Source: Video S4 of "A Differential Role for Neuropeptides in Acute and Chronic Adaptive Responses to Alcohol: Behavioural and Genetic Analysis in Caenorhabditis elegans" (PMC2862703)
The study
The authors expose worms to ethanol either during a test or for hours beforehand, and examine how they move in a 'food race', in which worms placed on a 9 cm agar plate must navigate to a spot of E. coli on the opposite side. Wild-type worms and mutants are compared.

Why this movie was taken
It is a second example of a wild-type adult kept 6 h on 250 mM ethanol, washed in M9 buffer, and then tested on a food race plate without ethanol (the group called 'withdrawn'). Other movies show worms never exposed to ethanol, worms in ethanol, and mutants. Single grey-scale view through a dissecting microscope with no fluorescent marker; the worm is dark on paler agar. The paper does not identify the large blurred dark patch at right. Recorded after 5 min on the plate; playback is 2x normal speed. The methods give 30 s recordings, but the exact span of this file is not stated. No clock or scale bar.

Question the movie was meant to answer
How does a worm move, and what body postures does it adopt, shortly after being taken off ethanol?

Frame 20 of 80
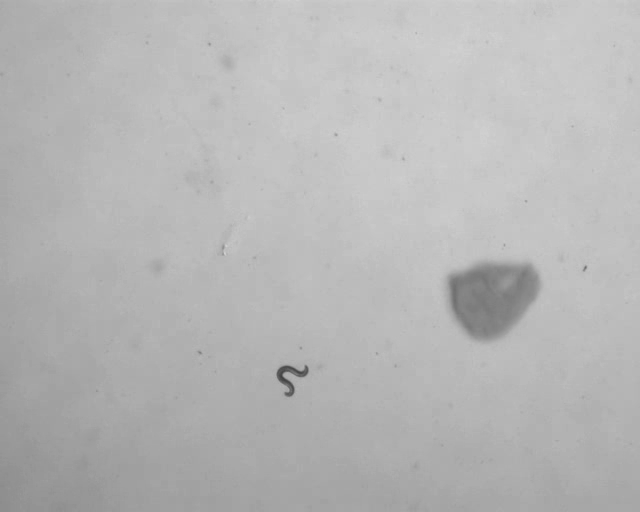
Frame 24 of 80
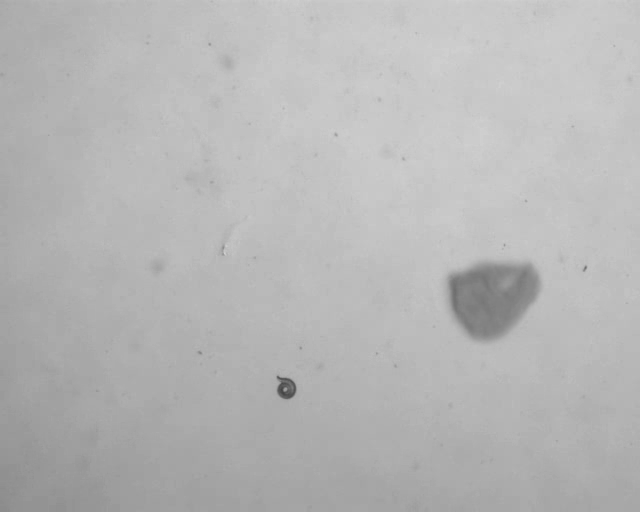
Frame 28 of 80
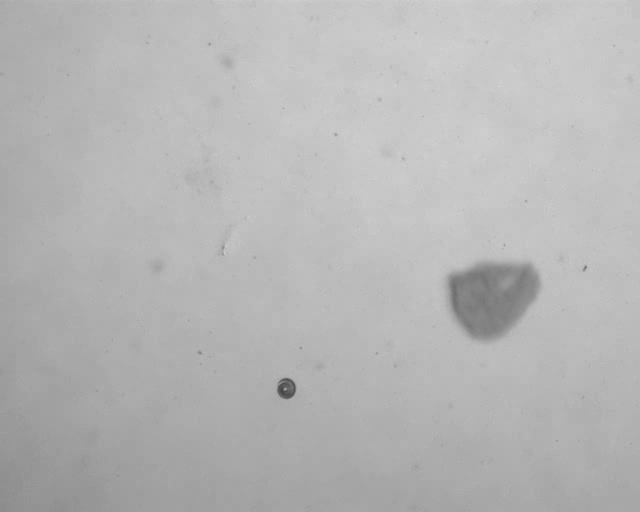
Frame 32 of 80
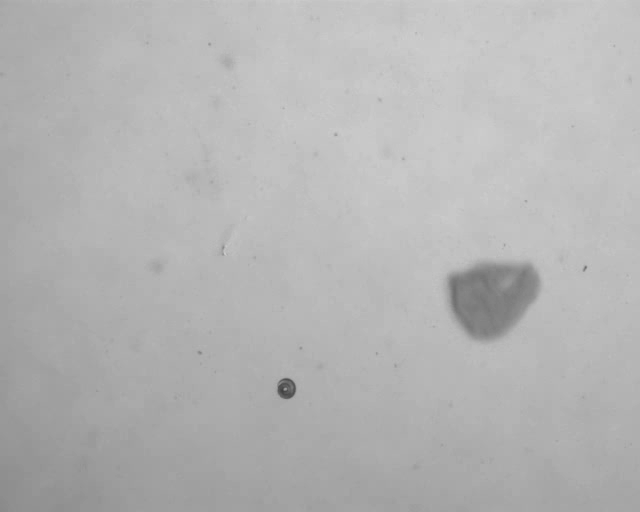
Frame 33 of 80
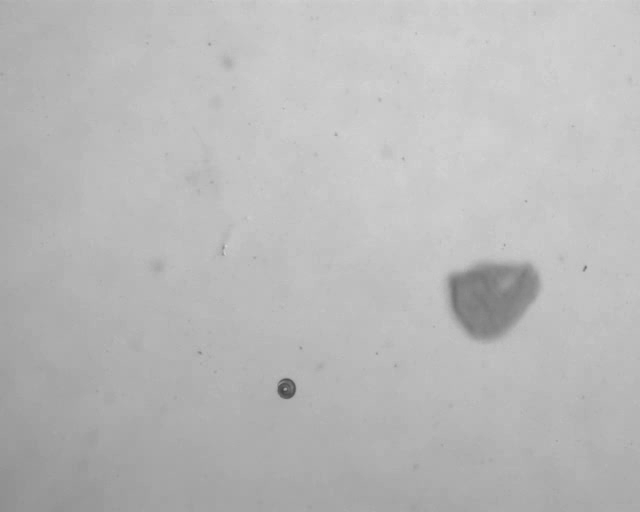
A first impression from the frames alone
Backing worm winds into a complete tail-in spiral and stays locked in it. In frames 21-25 the tail curls to one side, closes a loop, and the body slides in behind it until the head also disappears into the coil. In frames 25-33 outline, place and central opening stay the same, and my summary records the hold to frame 56. An ordinary omega turn is led by the head, is brief and passes straight into forward crawling; this coil is led by the tail and lasts many times longer than the winding. Inference: the inner-side muscles fail to release, or no counter-bend can start, perhaps because excitation and inhibition are unbalanced after ethanol removal. The background does not predict a spiral of this kind, and one animal cannot show that withdrawal causes it.

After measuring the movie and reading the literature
Backing worm curls into a ball and pauses
One worm recently taken off alcohol backs up tail-first into a tight spiral, sits still for several seconds, then backs out and turns away, which is the "curling into a ball after a reversal" that the paper itself reports and counts.

Cause and mechanism cannot be tested in this clip: it is one event in one worm, with no naive balls, no starved worms and no muscle or neuron signal. What can be tested is the act itself, and it is real.

A nematode that backs up normally ends with a head-led omega turn and crawls off. This worm, recently taken off ethanol, starts backing at about frame 10. Its tail closes a loop at 15-18 and the worm backs straight through. At 20-22 the tail closes again, and body and head are drawn in by frame 25. From 25 to 56 neighbouring silhouettes overlap by at least 97%, against mostly 55-84% when it moves; no frames are duplicated. The hold is 31-32 of 80 frames, about 6 s or 12 s depending on an unstated frame interval.

The tail is at the centre: after release, the end that pushes out carries the pale tail spike, although tip widths at frames 19-20 do not tell the ends apart. "Locked" is too strong. At 57-59 the worm unwinds by backing further, then makes an omega-like turn and crawls away. I earlier reported that the coil's opening narrowed in the hold; a count in every frame does not support that, only a slight widening before release.

A held spiral appears in 0 of 5 other movies. A tail-led loop without a hold appears clearly in 1 of 5, the rescued egl-3 worm (S8, 29-32). With three reversals there would still be a 44% chance of seeing no ball at the paper's rate, so the absence says little.

The paper settles most of the matter. Its S4 legend says the reversal is followed by "curling up into a tight ball", and its text gives 24% of reversals in withdrawn worms, 2% naive, 5% in ethanol and 3% in withdrawn worms on 50 mM ethanol. That is largely the frequency-and-rescue test the first reader asked for. It supports a withdrawal effect for the group, but not for this single event. Bendiness rises in wild-type withdrawal and not in egl-3 (Figs 10B, 11B), and the model figure calls the withdrawn waveform "loopy".

My reading, deep-bend backing that closes on itself plus a pause, is inference at about 60%. It fits the two unheld loops but not why only one loop in three was held. Failure of inner muscles to release remains possible and untested. Food deprivation was excluded for omega turns (Fig 7B), not, in what I read, for the ball.

Beyond the nearest paper, the source itself, only the innermost end, the hold time and the exit by backing are left, each n = 1. That is a small lead.

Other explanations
1) Inner-side muscle stays contracted or a counter-bend cannot start (first reader): untested. Against "locked": release begins within one frame by resumed backing (f56-57) and the worm then turns and crawls normally. The narrowing I first counted in its favour is withdrawn. About 25%.
2) Trapping by surface water after the M9 wash: not testable in the pixels; poor fit with relief to 3% on 50 mM ethanol. About 8%.
3) Food deprivation rather than ethanol removal: the paper excludes it for unaccompanied omega turns (Fig 7B); I found no balling count for starved worms, so open for the ball. About 7%; as a cause it competes with the 90%, not with the mechanics.
4) Chance in this one clip: naive worms ball after 2% of reversals, so this single event cannot be assigned to withdrawal; it does not explain the group difference.
5) Frozen or duplicated frames: rejected, 0 of 79 identical pairs and flickering background.
6) Head at the centre: about 5%; the end emerging at 57-62 carries the tail spike, though tip widths at 19-20 are undecided.

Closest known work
Nearest: PMC2862703 (the source, passages opened): same event, same movie, group frequencies and low-dose relief. Left as new: only tail innermost, hold time, and release by backing, n = 1.
PMC5030097 (opened): self-occluding omega and delta turns in normal worms; the escape-response omega turn is a head-to-tail pulse ending in forward crawling; no long tail-in hold in the passages read; notes coiling in various mutants.
PMC4646455 (opened): FRPR-4 overexpression gives exaggerated bends via the DVA neuron and also affects quiescence; no ball in the passages read.
PMC13008063 (opened, ethanol withdrawal 2026): no match for coil, curl, omega, posture.
Abstract only: PMC3614513 (tyramine and the tight ventral turn), PMC4595081 (posture detection in severe coilers).

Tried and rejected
Narrowing of the coil opening as a sign of active contraction: withdrawn after counting every frame. Duplicate frames (none). Uncorrected frame difference as a stillness test: swamped by lamp flicker, replaced in a check. Tip width for head/tail at 19-20: undecided. Held spirals in five other movies: none, with too few reversals to test 24%. Could not be run: balling in starved worms, leading end in other balls, muscle or neuron activity, exact seconds.

